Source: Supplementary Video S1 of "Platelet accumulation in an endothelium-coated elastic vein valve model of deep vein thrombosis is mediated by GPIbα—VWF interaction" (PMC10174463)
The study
The authors build a microfluidic vein-on-a-chip (PDMS channel, moving PEGDA valve leaflets, lining of human umbilical vein endothelial cells) and study platelet behaviour at the valve under pulsatile flow.

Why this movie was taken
It is the unchallenged condition, with no agonist or inhibitor, in a "symmetrical" valve: both leaflets are flexible, though not identically. Human platelets labelled with Calcein Red-Orange (bright in fluorescence) were put back into citrated whole blood and perfused at 37°C, pulsed at 0–120 mbar, 1 Hz, against constant backflow. Single greyscale panel: the first frame shows the channel and two leaflets in what looks like transmitted light; the last looks like fluorescence. The paper separates the luminal side plus tip (TL) from the sinus side plus tip (TS) of each leaflet. Which leaflet is more flexible is not marked. Printed clock 00:00 to 02:38 min; scale bar 100 µm.

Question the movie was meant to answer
Do unchallenged platelets deposit on the leaflets under pulsatile flow and, if so, where and when?

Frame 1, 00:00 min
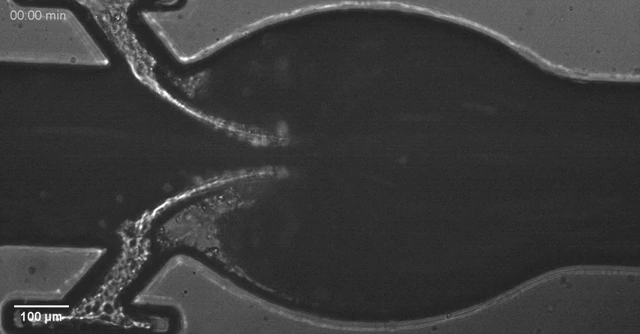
A venous valve lets blood return toward the heart and closes when flow reverses. Here two flexible PEGDA leaflets, anchored at the channel walls and lined with umbilical vein endothelial cells, point downstream into a widened sinus. Each forward pulse should push them apart, and the backflow should bring them together. Healthy endothelium restrains platelets with nitric oxide, prostacyclin and CD39, but in real veins the valve pockets, with their slow and disturbed flow, are where thrombi tend to start (PMC11797557). The experiment asks whether unstimulated platelets stick anyway, and whether they favour the tip, luminal or sinus side. Citrate binds calcium, so thrombin and fibrin should contribute little, and any early deposit would be mainly platelets.

At the start, the valve is partly open: the tips leave a gap of roughly 50 µm. The lumen is dark, probably because red cells absorb the transmitted light, and faint streaks suggest material carried in the stream. The leaflets carry a rough, patchy coat, thicker toward the tips, which may be endothelium, gel texture or cells already attached. The pockets just behind the leaflets transmit far more light than the lumen and look granular, more so behind the lower leaflet. They are probably still filled with blood-free buffer, through which cells or debris can be seen, so the sinus has not yet been washed by blood. Because this contrast is not platelet-specific, neither the coat nor the grains count as platelet deposition, and they form the baseline.

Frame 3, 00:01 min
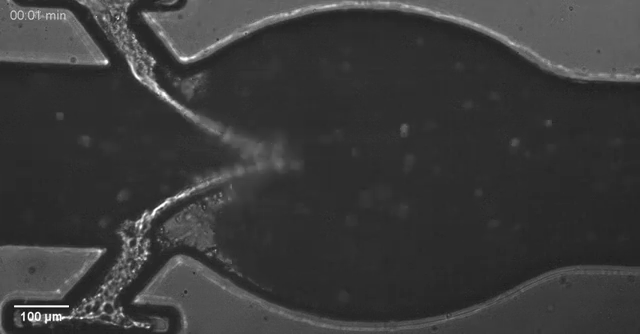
The valve closes: as forward pressure drops in the pulse, the backflow probably pushes the leaflets together, so the roughly 50 µm gap disappears and the tips meet or overlap. The upper leaflet makes most of the movement, losing its curve and swinging across the midline, while the lower tip rises only slightly. This suggests the upper leaflet is the more flexible, although uneven pressure could contribute.

Flow slows with closure: suspended bodies in the lumen and sinus, previously faint streaks, now show as separate rounded spots. They could be labelled platelets, small aggregates or leukocytes, and none can be called adherent. Behind the lower leaflet, the outer fringe of the clear granular pocket shortens while its main body stays, which fits blood edging into the remaining buffer, or the moving leaflet displacing it.

The hazy tips probably reflect motion or tilting out of focus, so their apparent thickening is not evidence of platelet deposition within one second.

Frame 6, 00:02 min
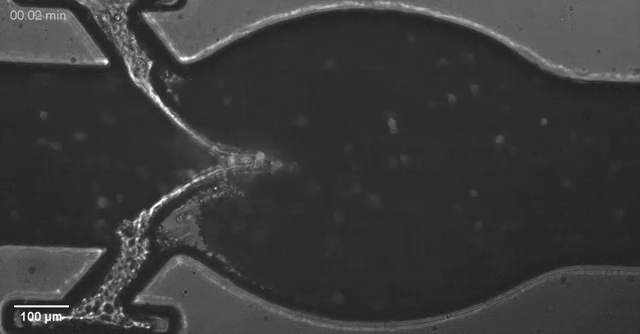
The valve stays shut and its seal settles as retrograde pressure loads the sinus side. The upper leaflet bows farther upstream and its tip lies against the lower one along a stretch of wall, rather than meeting it at a point. This fits a compliant gel sheet under backflow and strengthens the case that the upper leaflet is the more flexible. The tip haze resolves into overlapping edges and a few rounded bodies, supporting the earlier focus explanation; those bodies could be coat cells or trapped blood cells.

Suspended bodies on both sides drift upstream, the faster ones by roughly 20–30 µm, consistent with slow backflow, leakage or leaflet displacement. Others in the sinus move much less, so the backflow is uneven there. The continuous tracks make an intervening forward pulse unlikely.

The clear patch in the upper pocket breaks into smaller pieces, while beneath the lower leaflet the main patch narrows and its fringe reaches toward the tip. Blood is probably invading the last blood-free buffer, so the sinus pockets are washed only slowly; none of this establishes platelet adhesion.

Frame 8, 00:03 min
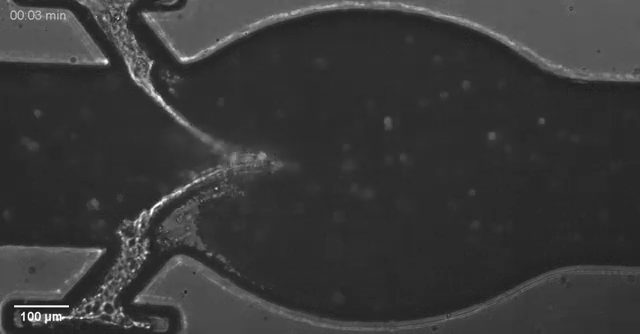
The valve stays shut while the backflow fades, so its leaflets now act as a nearly static barrier. Suspended bodies keep creeping upstream on both sides, but by only about 5–17 µm, less than before and mostly early in the interval. The small movement on the luminal side fits residual leakage or slight leaflet bulging.

The upper leaflet keeps its bowed shape, but its free end blurs late in the interval while the lower leaflet stays sharp. Because nearby suspended bodies are also distinct, this probably reflects local tilting or slipping of the compliant tip, perhaps the first movement toward reopening, rather than platelets arriving.

The clear granular pockets hold their position while free bodies drift, so the space right behind the leaflets is sheltered and hardly exchanges with the sinus during closure. The grains were there at the start and have not visibly grown, so they are not evidence of new platelet deposition. No forward stroke has appeared for about two seconds of printed clock, although free bodies can be followed from frame to frame. If the pump really beats at 1 Hz, the printed clock probably runs faster than the events.

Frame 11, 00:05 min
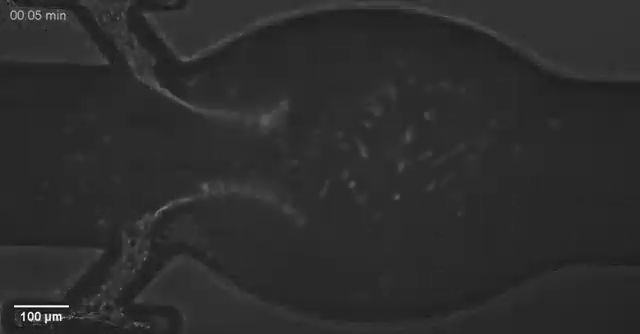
The valve reopens: forward pressure now overcomes the backflow and drives blood through. The tips part slowly at first, pass a gap of about 55 µm, then spread until the narrowest opening is roughly 140 µm, wider than at the start. Both free ends flare toward the sinus walls and travel similar distances, so the opening weakens my earlier inference that the upper leaflet is clearly more flexible.

As the valve opens, the sinus's drifting bodies disappear from view, probably displaced or blurred by fast flow. A cluster of short streaks then appears just downstream of the opening. Their differing directions suggest an incoming jet rolling into recirculating eddies, which could carry platelets toward the sinus side. They are probably labelled blood cells, and they are moving, not adherent.

Rounded bodies ride with the upper tip, and one rides on the lower leaflet's luminal face, so these are probably attached. They were already there before opening, so they are not clearly new platelets. The whole field dims, including fixed walls, so the fainter leaflets do not indicate coat loss.

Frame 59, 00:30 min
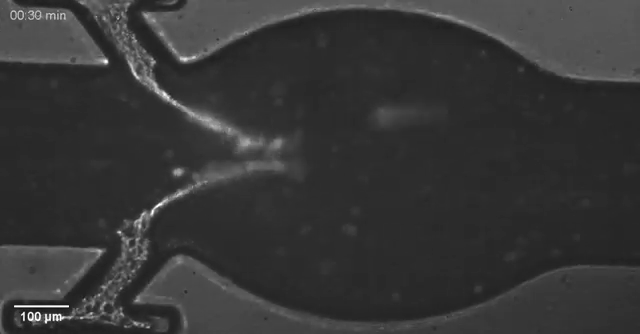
Platelets are probably already adhering to the contact zone, without any agonist. When the transmitted light fades from about 00:06 to 00:14, the leaflets nearly vanish but a bright line remains where they meet, with a knob at the upper tip, so this signal is mainly fluorescence from labelled platelets. When the valve opens around 00:10, the line divides: a short streak and tip knob leave with the upper leaflet and several beads with the lower. The same arrangement returns at each closure through 00:30, so these platelets outlast the flow. Some may include bodies already present before 00:05, and soft focus hides how many there are.

A compact body just upstream of the contact zone, present from about 00:16, stays in place while the lower leaflet moves past it. It is therefore probably stuck to the channel floor or roof, not to the leaflet. A larger free cluster drifts upstream in the sinus during closure, then streaks downstream as the valve reopens, showing that flow can return material toward the leaflets without it sticking.

After the single wide stroke at 00:05, each opening returns to roughly 45 µm, much as at the start, so that surge was not the normal opening. Blood has replaced the clear fluid in both sinus pockets. During closure the upper leaflet again swings about twice as far as the lower, supporting its greater flexibility.

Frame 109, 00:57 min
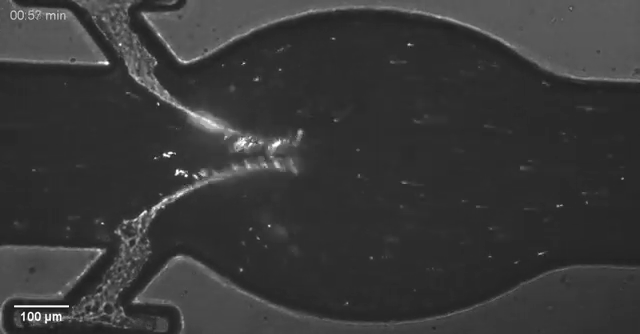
Platelets are now very probably adhering to the luminal contact zone and tip of both leaflets, without any agonist, and their number is rising. Rows and clumps of bright, few-micrometre spots ride with the tips through opening and closure, surviving both the forward jet and leaflet contact. The upper leaflet carries two denser clumps and the lower a beaded row, while the sinus faces look comparatively bare. The picture sharpens abruptly at about 00:35, revealing spots that blur had hidden, so growth across that moment cannot be judged. From 00:37 on, with focus steady, the bright deposit in the open valve still grows by about a third, which is new platelet adhesion. The contact zone may favour adhesion through disturbed shear, repeated contact or local endothelial damage; these remain guesses.

The body upstream of the contact zone resolves into small spots that stay put while the leaflet moves, confirming that it sits on the channel floor or roof.

During the forward stroke, spots behind the leaflets remain distinct while those in the mainstream vanish or streak. Sinus flow is therefore sluggish, yet slow flow alone has not yet produced comparable accumulation there.

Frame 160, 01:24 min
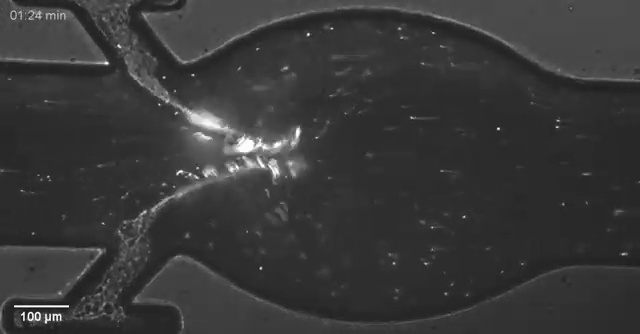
Platelets keep accumulating on the luminal contact zone and tips. Up to 01:16 the deposits grow slowly, by about another fifth, at the sites already occupied. Between two neighbouring frames at 01:16–01:17, with the valve shut, every free platelet is replaced and the deposits are suddenly denser, so the recording resumes here after an unrecorded gap. The upper leaflet's two clumps are now a solid mass continuing toward the tip, and the lower leaflet's beads have enlarged into knobs. Free platelets also look brighter by roughly a third; allowing for that, the deposits are perhaps 15–45% larger, so growth is likely but its rate cannot be read. When the valve shuts, the facing deposits press into one continuous band, yet separate with their own leaflet on opening, so they have not glued the valve closed.

Growth at existing sites suggests that bound platelets recruit more, possibly through von Willebrand factor or fibrinogen bridges and released ADP, none of which is visible here. Leaflet contact may also press captured cells together.

Hazy bodies pass behind the lower tip but do not stay with it, and the sinus faces remain comparatively bare. One cluster on the floor or roof has gone; its neighbour remains.

The leaflets take ten frames per cycle, about 5 s on the clock. At 1 Hz those frames would be 0.1 s apart, as in earlier work with this kind of valve (PMC7497694), so the printed clock probably overstates elapsed time within each stretch.

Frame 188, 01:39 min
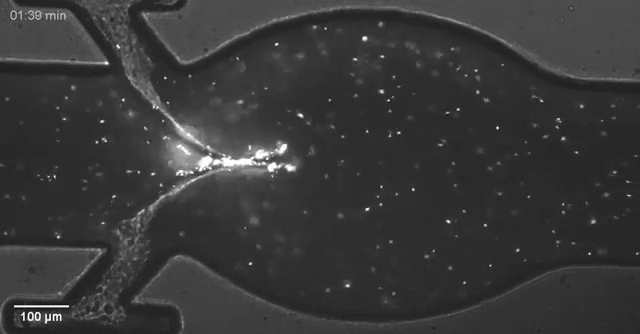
The platelet deposits hold through three more strokes. The valve opens quickly, stays open about 1.5 s by the printed clock, then shuts. On opening, the upper leaflet keeps its dense luminal mass and tip clump, and the lower its beaded row. Closure presses them into one band while the tips stay slightly splayed, perhaps propped apart by platelets. Neither leaflet visibly sheds a large piece. The bright area of the open valve rises by less than a tenth, so growth since 01:24 is slight at most.

In the open phase the deposits leave about 40 µm between them, only a little less than the roughly 45 µm of the early regular cycles. The leaflet walls still swing back to the same open position, so platelet bulk accounts for the small narrowing, and nothing here shows a stiffer valve or a weaker pulse.

The forward jet leaves curved streaks at its edges, perhaps blood turning into the sinus. The hazy material behind the lower leaflet does not follow its tip during closure and changes from stroke to stroke, so it is probably loose. Haze around the upper leaflet probably marks out-of-focus deposit, so its side is uncertain.

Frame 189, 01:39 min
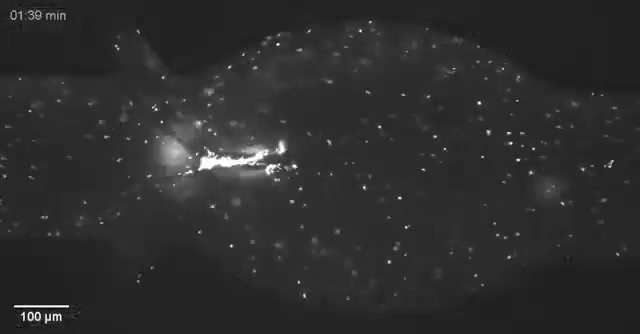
The valve is shut, and its deposit now shows as predominantly labelled platelets: with the transmitted light off, the leaflets almost vanish while the contact-zone band and tip clumps stay intensely bright. This weakens the leukocyte and endothelial-cell alternatives, although dye transfer to other cells remains possible. Platelets form a nearly continuous mass where the luminal faces meet, ending in a tall clump on the upper tip and smaller knots on the lower. Only scattered spots mark the leaflet roots and sinus wall. Adhesion therefore favours the luminal contact zone and tips; a faint parallel line along the upper leaflet might be sinus-side platelets or out-of-focus signal.

The small bodies suspended in blood also fluoresce, so most are probably single platelets or small aggregates. The large hazy glow upstream of the contact zone is probably out-of-focus deposit, but whether it belongs to the leaflets or to the channel floor or roof cannot be told from a closed valve.

The clock has barely advanced, yet none of the free platelets carries over from the frame before. The recording has therefore been interrupted for an unknown time, and the fuller band does not establish sudden growth.

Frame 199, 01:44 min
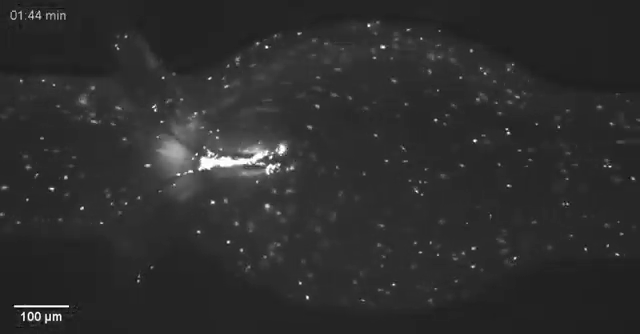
The platelet deposits withstand another full opening and closure, and separating the leaflets shows how unevenly they are shared. The upper leaflet carries a thick luminal mass continuing to its tip, while the lower has a thinner, broken row ending in a tip knob. They part cleanly, then press back into nearly the same band, so adhesion exceeds the pull of jet and contact, and no clear growth or loss occurs in this cycle. The opening between deposits is again only about 40 µm, so platelet bulk probably narrows the path slightly.

The faint line parallel to the upper leaflet disappears on opening, making out-of-focus signal likelier than sinus-side platelets. The large upstream glow also gives way to a patch beside each leaflet, so it moves with the valve and is probably out-of-focus platelet deposit on the leaflets.

Streaks arc through the upper sinus during the jet, but spots close behind the leaflets remain distinct, confirming sluggish pockets without comparable deposition. A hazy body downstream is swept away, so it was loose.

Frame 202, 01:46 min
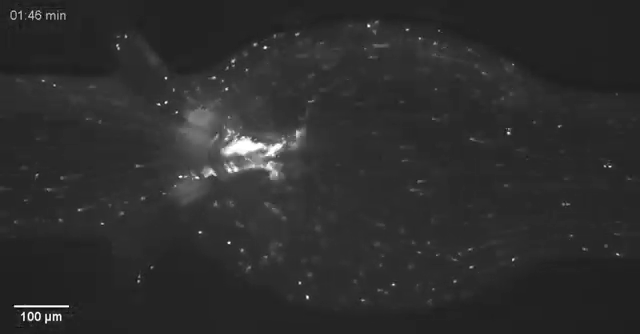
The platelet deposits ride out another closed phase, then come apart as the forward pulse reopens the valve. While it is shut, the contact-zone band and both tip clumps barely change. Streaks in the upper sinus settle into separate spots as recirculation dies away, and some platelets upstream creep slowly backward, consistent with residual backflow.

Opening is abrupt. The upper leaflet lifts its thick mass and tip clump toward its sinus and roughly 30–45 µm downstream, while the lower leaflet's tip knob hardly shifts. This again supports greater flexibility in the upper leaflet, perhaps because it springs out of its bow. A faint veil between the parting deposits, and a thin trail from the upper tip, could be stretched platelet strands, but motion blur fits equally well.

The upstream glow splits and follows the leaflets again, so it is probably out-of-focus leaflet deposit. Mainstream platelets now streak past, while a few along the upper sinus wall stay fixed, so sparse adhesion there is likely. No net growth or shedding is evident.

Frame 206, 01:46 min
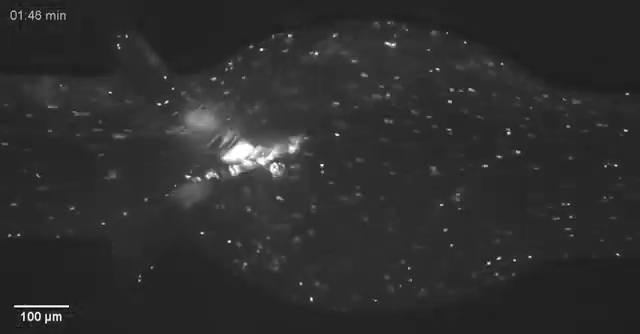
The adherent platelets complete another stroke: the valve finishes opening, holds nearly still for roughly a second by the printed clock, then shuts again by 01:48. With the leaflets at rest, the deposits come into sharp relief: a thick mass on the upper luminal face trailing into a beaded line to its tip, and a thin row on the lower ending in a ring-like knob about 25 µm wide, perhaps platelets wrapped around the rounded tip. The gap stays near 40 µm, with no clear growth or shedding.

The veil and tip trail I suggested might be platelet strands vanish at rest, so motion blur is likelier. On closure, both tips move inward by roughly 25–35 µm, so the lower leaflet is also flexible.

Forward flow fans out past the tips and curves along the sinus walls toward the outlet, so some arcs I called recirculation are probably this spreading stream. It skirts the pockets behind the leaflets, where platelets barely drift yet do not accumulate comparably.

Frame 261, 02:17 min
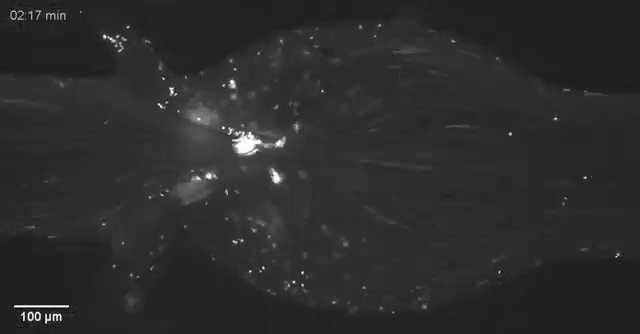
The deposits stay essentially unchanged, stroke after stroke, until 02:05, and then differ sharply between two neighbouring frames. The free platelets are all replaced at the same moment, so the recording has been interrupted for an unknown time, and what happened in between was not filmed. Afterwards the upper leaflet's platelets form a compact luminal mass about 40 µm across, joined by a thin tail to a tip clump. The lower leaflet keeps only a few beads near its base and an irregular tip knob, with a nearly bare stretch between.

Bright deposit falls by about two thirds on the lower leaflet and by nearly a third on the upper, while free platelets look equally bright. Both leaflets have therefore probably shed platelets; the upper mass has become more compact, not larger, so the lower row did not simply move onto it. A changed focal plane could explain part of this, although the remaining beads and knob are sharp. In earlier work with stiff symmetrical valves, a tip aggregate also grew quickly, levelled off and then detached (PMC7497694).

A cluster at the upper leaflet's anchorage, with more spots along its root, appears at the same break. They persist through the following cycles to 02:17, so they are probably adherent or trapped in a sheltered crevice.

The valve still opens and shuts, and the closed tips remain slightly splayed. The pocket behind the lower leaflet holds hazy bodies, but no comparable mass forms on either sinus face.

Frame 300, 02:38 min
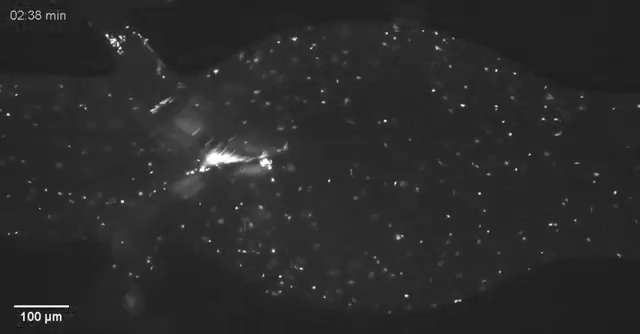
The platelet deposits stay attached as the valve opens, remains open about 2 s by the printed clock, shuts, and starts reopening. The upper luminal mass keeps its lump-and-tail shape until about 02:31, when the free platelets are again all replaced between neighbouring frames, marking another unrecorded gap. After it, the mass lies as a tapering crescent along the leaflet and its bright area is almost the same, so platelets were probably rearranged, or seen in a different plane, without clear net growth. The lower leaflet's middle stretch remains bare beside sharply focused beads, which makes true platelet loss likelier than a focus effect. On closure the upper mass presses against that stretch, fitting removal by contact, though no transfer is visible.

Spots at the upper root swing with the leaflet, so they are probably adherent, while the anchorage cluster stays fixed. The spikes on the reopening mass match the streaking of these root spots, so they are motion blur rather than platelet strands.

A bright body behind the upper leaflet has gone, so it was probably loose. Unchallenged platelets have therefore deposited and persisted, mainly on luminal contact zones and tips, with most on the apparently more flexible upper leaflet.

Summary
Forward pressure pushes two flexible, endothelium-lined leaflets apart and backflow closes them, while labelled platelets stream past in whole blood. The valve starts partly open, shuts by 00:01, opens once to about 140 µm at 00:05, then settles into regular cycles opening to roughly 45 µm. Blood replaces the clear fluid in the sinus pockets by about 00:15. In the dim light of 00:06–00:14 a fluorescent line already marks the contact zone and divides between the leaflets on opening, so platelets are adhering by then. In sharp focus from 00:37 to 01:16 the deposits grow steadily, by about two thirds. Free platelets are replaced all at once at 01:16, 01:39, 02:05 and 02:31, so the movie joins separate recordings. After the first break the deposits are denser; after the second, fluorescence alone confirms mainly platelets, stable to 02:05. After the third, the lower leaflet's middle stretch is nearly bare, the upper mass is compact but smaller, and platelets sit at the upper root. After the fourth, the upper mass is a crescent of similar size. The valve never seals shut permanently. One cycle is ten frames; at 1 Hz that is 0.1 s per frame, so the printed clock is not true elapsed time.

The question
Yes: platelets without added agonist deposit on both leaflets, mainly on the luminal contact zone and tips (TL), and most on the upper, apparently more flexible leaflet. Deposition is probable from 00:06–00:14, clear from 00:37, growing to 01:16 and confirmed as mainly platelets at 01:39. Sinus faces (TS, excluding the shared tip) gain no comparable mass. The movie answers whether and where clearly for this valve, but when only in order: starting deposits are unknown, early focus is soft, and four gaps and a stretched clock hide true rates. In the companion movie of an unchallenged non-symmetrical valve, platelets also build up on the luminal side and tip of the leaflet that moves more. "Unchallenged" does not exclude activation by handling, damaged endothelium or bare gel.

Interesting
1. Across the unfilmed gap at 02:05, bright deposit falls by about two thirds on the lower leaflet and nearly a third on the upper, so shedding is likelier than transfer to the upper mass. I am fairly confident of the lower loss, less of the upper, and not of the cause; focus may have changed. In earlier work with stiff symmetrical valves, a tip aggregate levelled off and then detached (PMC7497694). Continuous confocal imaging with each leaflet's platelets photomarked, plus downstream embolus counts, would test it.

2. Platelets favour the contact zone over the sluggish pockets behind the leaflets. Contact may injure endothelium, or disturbed flow may expose von Willebrand factor; reversing flow makes von Willebrand factor–platelet tangles on stimulated endothelium elsewhere (PMC11797557). In the companion movies, clumps still form with eptifibatide, while leaflets stay nearly bare with OS-1, a peptide known to block GPIbα. That favours GPIb–von Willebrand factor capture, but exposure and donors may differ. Staining VE-cadherin and von Willebrand factor, and preventing leaflet contact at matched flow, would separate the causes.

3. The deposits scarcely narrow the valve: the opening between them goes from about 45 to 40 µm before 02:05, and the leaflet walls return to the same open position from the start to 01:36. Platelets this dense therefore add bulk without visibly stiffening the leaflets; confidence is moderate, because only one plane is seen. Recording pressure and leaflet motion with and without deposits would test it.

